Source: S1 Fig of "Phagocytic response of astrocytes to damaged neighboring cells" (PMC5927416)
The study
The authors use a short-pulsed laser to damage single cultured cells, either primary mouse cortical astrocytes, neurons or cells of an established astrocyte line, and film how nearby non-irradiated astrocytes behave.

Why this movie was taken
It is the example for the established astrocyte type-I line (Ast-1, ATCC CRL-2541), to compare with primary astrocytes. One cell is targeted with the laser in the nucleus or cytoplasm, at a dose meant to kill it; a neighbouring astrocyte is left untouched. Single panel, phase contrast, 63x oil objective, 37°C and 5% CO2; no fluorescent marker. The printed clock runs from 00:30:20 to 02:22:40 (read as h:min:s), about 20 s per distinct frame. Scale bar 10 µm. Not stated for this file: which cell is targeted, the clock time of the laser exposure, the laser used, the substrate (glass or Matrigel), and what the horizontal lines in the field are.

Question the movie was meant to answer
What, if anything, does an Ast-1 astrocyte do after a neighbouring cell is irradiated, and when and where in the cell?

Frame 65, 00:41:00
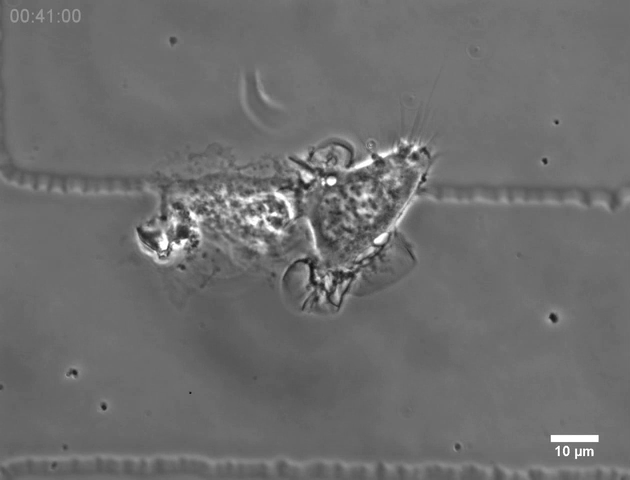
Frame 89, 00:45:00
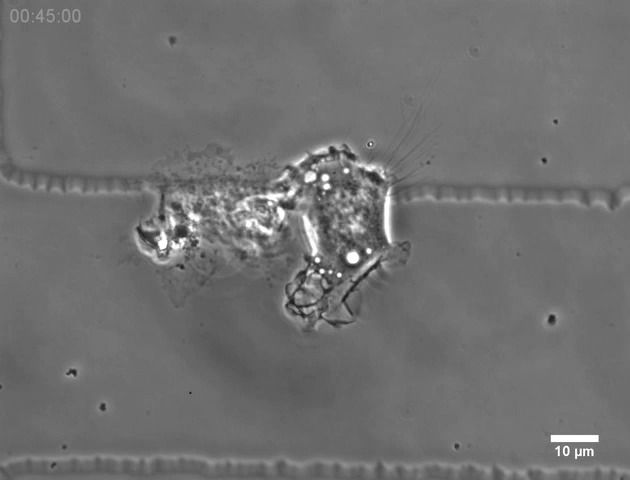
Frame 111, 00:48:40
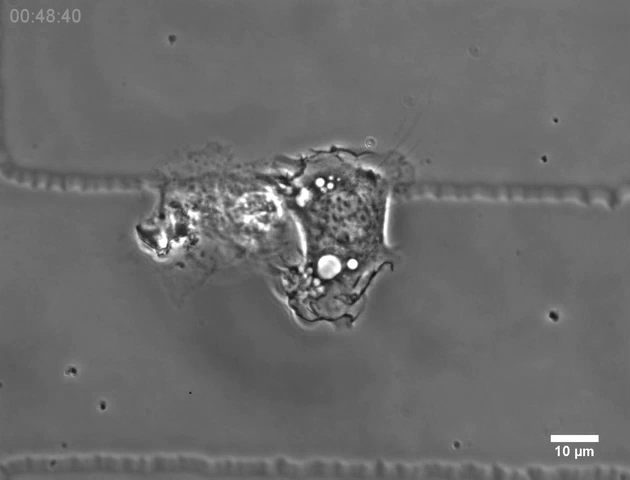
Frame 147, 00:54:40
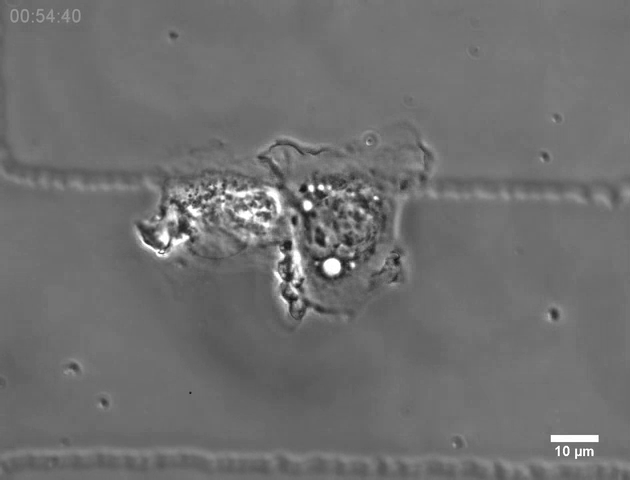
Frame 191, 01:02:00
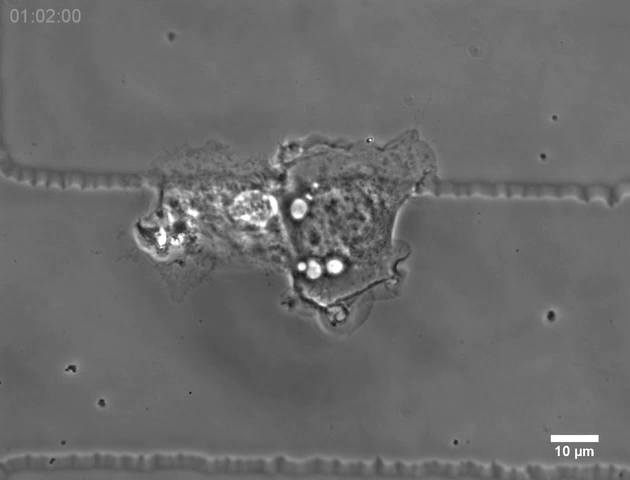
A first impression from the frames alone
Large vacuole uptake often follows loss of spread area, suggesting control by membrane slack more than by the corpse. Seen: no large phase-bright vacuoles before injury or during the first minutes after it. They appear from about 00:40:20, as the far side withdraws. Later rounds also follow retreats: a vacuole of about 6 µm forms at 01:35:40, just after the tail retreats at 01:32:20-01:34:20, and a string of pockets forms at 01:55:40, just after the largest contraction. In the well-spread states at 01:44-01:51 and after 02:09, few or no new large vacuoles appear. Known: ruffle closure can yield macropinosomes, and low membrane tension or surplus membrane can favour internalisation. Inference: contraction creates surplus membrane that is retrieved as macropinosomes, so the corpse may act only indirectly, by triggering contraction. Counterexample: contact-side uptake at 00:55-01:02 occurs during re-spreading.

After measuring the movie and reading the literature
Vacuoles come from ruffles, not clearly from shrinkage
In one filmed astrocyte whose neighbour was killed by a laser, at least three of seven vacuole-forming episodes could be watched starting as ruffles folding shut, while the link to cell shrinkage fades once two of the seven episodes are left out.

When a cell dies beside it, this one Ast-1 astrocyte swallows fluid. The first reader proposed that shrinkage leaves slack membrane and so controls the uptake. The direct tests of that (a tension probe, blocked contraction, an unirradiated pair) cannot be run on this movie, so tension remains untested. What can be tested is timing.

The described events are real. Vacuoles appear at about 00:40 as the far side withdraws, a large one at about 01:35, and a string after the deepest contraction at about 01:55. The well-spread states are quiet. The list was incomplete: one large vacuole seals beside the corpse at 01:09-01:13 without area loss, a fold closes at about 01:21 during area loss, and a cluster forms at 01:31-01:33, before the tail withdrawal.

After drift correction I compared births with area change. Ten of 14 births follow a four-minute loss (p=0.07), in a movie that is losing area 49% of the time. Collapsed to seven episodes, 5 of 7 follow a four-minute loss (p=0.009) and 6 of 7 an eight-minute loss (p=0.003); 5 of 7 contractions have births. These favour the reader. But without the 01:55 event p=0.16, and without the first burst too p=0.23. Two of 7 contractions have no birth, and a 41% loss goes with far less bright vacuole volume than a 15% loss (about 14 against 78 µm³).

In 3 of 7 episodes vacuoles can be watched going from a dark-rimmed fold to a round body; three more start among ruffles less clearly. Births sit at high ruffle index (p=0.004), but this also weakens without the first burst (p=0.14), and ruffling was strong for minutes before any vacuole and at 82-90 min with few births. The seventh episode, the late string, shows no ruffle: a bright line beads into pockets, and infold or cleft over debris cannot be decided.

One of five other movies partly agrees: in S4 big vacuoles seal as the tail collapses, though smaller ones precede it. In S3 the vesicle-forming cell touches the corpse but also shows retraction fibres.

The source paper shows this pair in Fig 2B and says ruffling yields the vesicles; in what I read it does not treat area or tension. Stretch-release dilations are known but are passive and brief; engulfing astrocytes with such vacuoles are known.

I conclude that ruffle closure is seen, an association with contraction is possible but fragile, and control by slack rather than corpse is not supported. Whether the corpse drives the ruffling is equally untested.

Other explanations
1. Membrane slack from contraction as the main control (first reader): about 15%. For: 5 of 7 contractions have births; 5 of 7 episodes follow 4-min loss (p=0.009) and 6 of 7 follow 8-min loss (p=0.003); still p=0.04 without the first burst. Against: p=0.16 without the 01:55 event and 0.23 without both; births at 56, 59.7 and 72.3 min without 4-min loss; 2 of 7 contractions without births; no scaling with loss. With seven episodes a weak link cannot be excluded. Spread area is not membrane area or tension, so the tension claim itself is untested.

2. Mixed origin: ruffle closure for most, infolding of a compressed sheet for the 01:53-01:56 string (1 of 7). About 40%, compatible with the best explanation. A bright line between nucleus and corpse appears as the cell contracts and beads into pockets, with no ruffle seen; an infold, a cleft over debris and a thickening halo cannot be told apart.

3. Contraction and ruffling are both early effects of the injury and coincide: at least 50% for the first burst; not separable in one cell.

4. Passive vacuole-like dilations from water expelled under the cell: about 5%. Vacuoles last tens of minutes and 3 of 7 episodes start in visible folds.

5. Optical artefact: below 3% for the round vacuoles; they persist, move and shrink over many frames.

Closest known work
Nearest: PMC5927416 (source, opened): same cell, ruffling and ruffle-derived vesicles. Left as new: only the area timing, which does not support control by slack, and the single late string.

PMC3312890 (opened by passages): astrocytes after scratch injury hold dead cells in macropinocytosis-like fluid vacuoles. Same kind of response; no area timing.

PMC4490354 (opened by passages): stretch release or osmotic change makes membrane reservoirs and vacuole-like dilations. Closest to the slack idea; passive, resorbed in about 2-3 min, and dilations follow water confinement more than surplus area. Here vacuoles last tens of minutes.

PMC8355319 (not opened, abstract): most macropinosomes form by collision of ruffles.

PMC9012786 (not opened, abstract): Piezo1 activation inhibits ruffle formation and macropinocytosis in A431 cells.

Macropinocytosis after an acute fall in membrane tension is known to me only from memory; my searches did not find it.

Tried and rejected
Union outline of corpse plus survivor as spread area: kept only beside x>270, because the survivor overlaps the corpse and neither is exact. Bright-blob volume as an uptake rate: rejected, because vacuoles brighten after sealing, shrink and merge; births dated by eye instead, not blind to the hypothesis. 14 births as independent events: replaced by seven episodes and a circular shift. Area in S4: not done, the cell crosses the frame edge. Low absolute area at births (x>270 p=0.005, union p=0.001), which favours the slack idea, was not counted because area drifts up while vacuoles fade; the ruffle index at births has the same weakness, since it drifts down. Many lags and two area measures were tried, with no multiple-test correction.

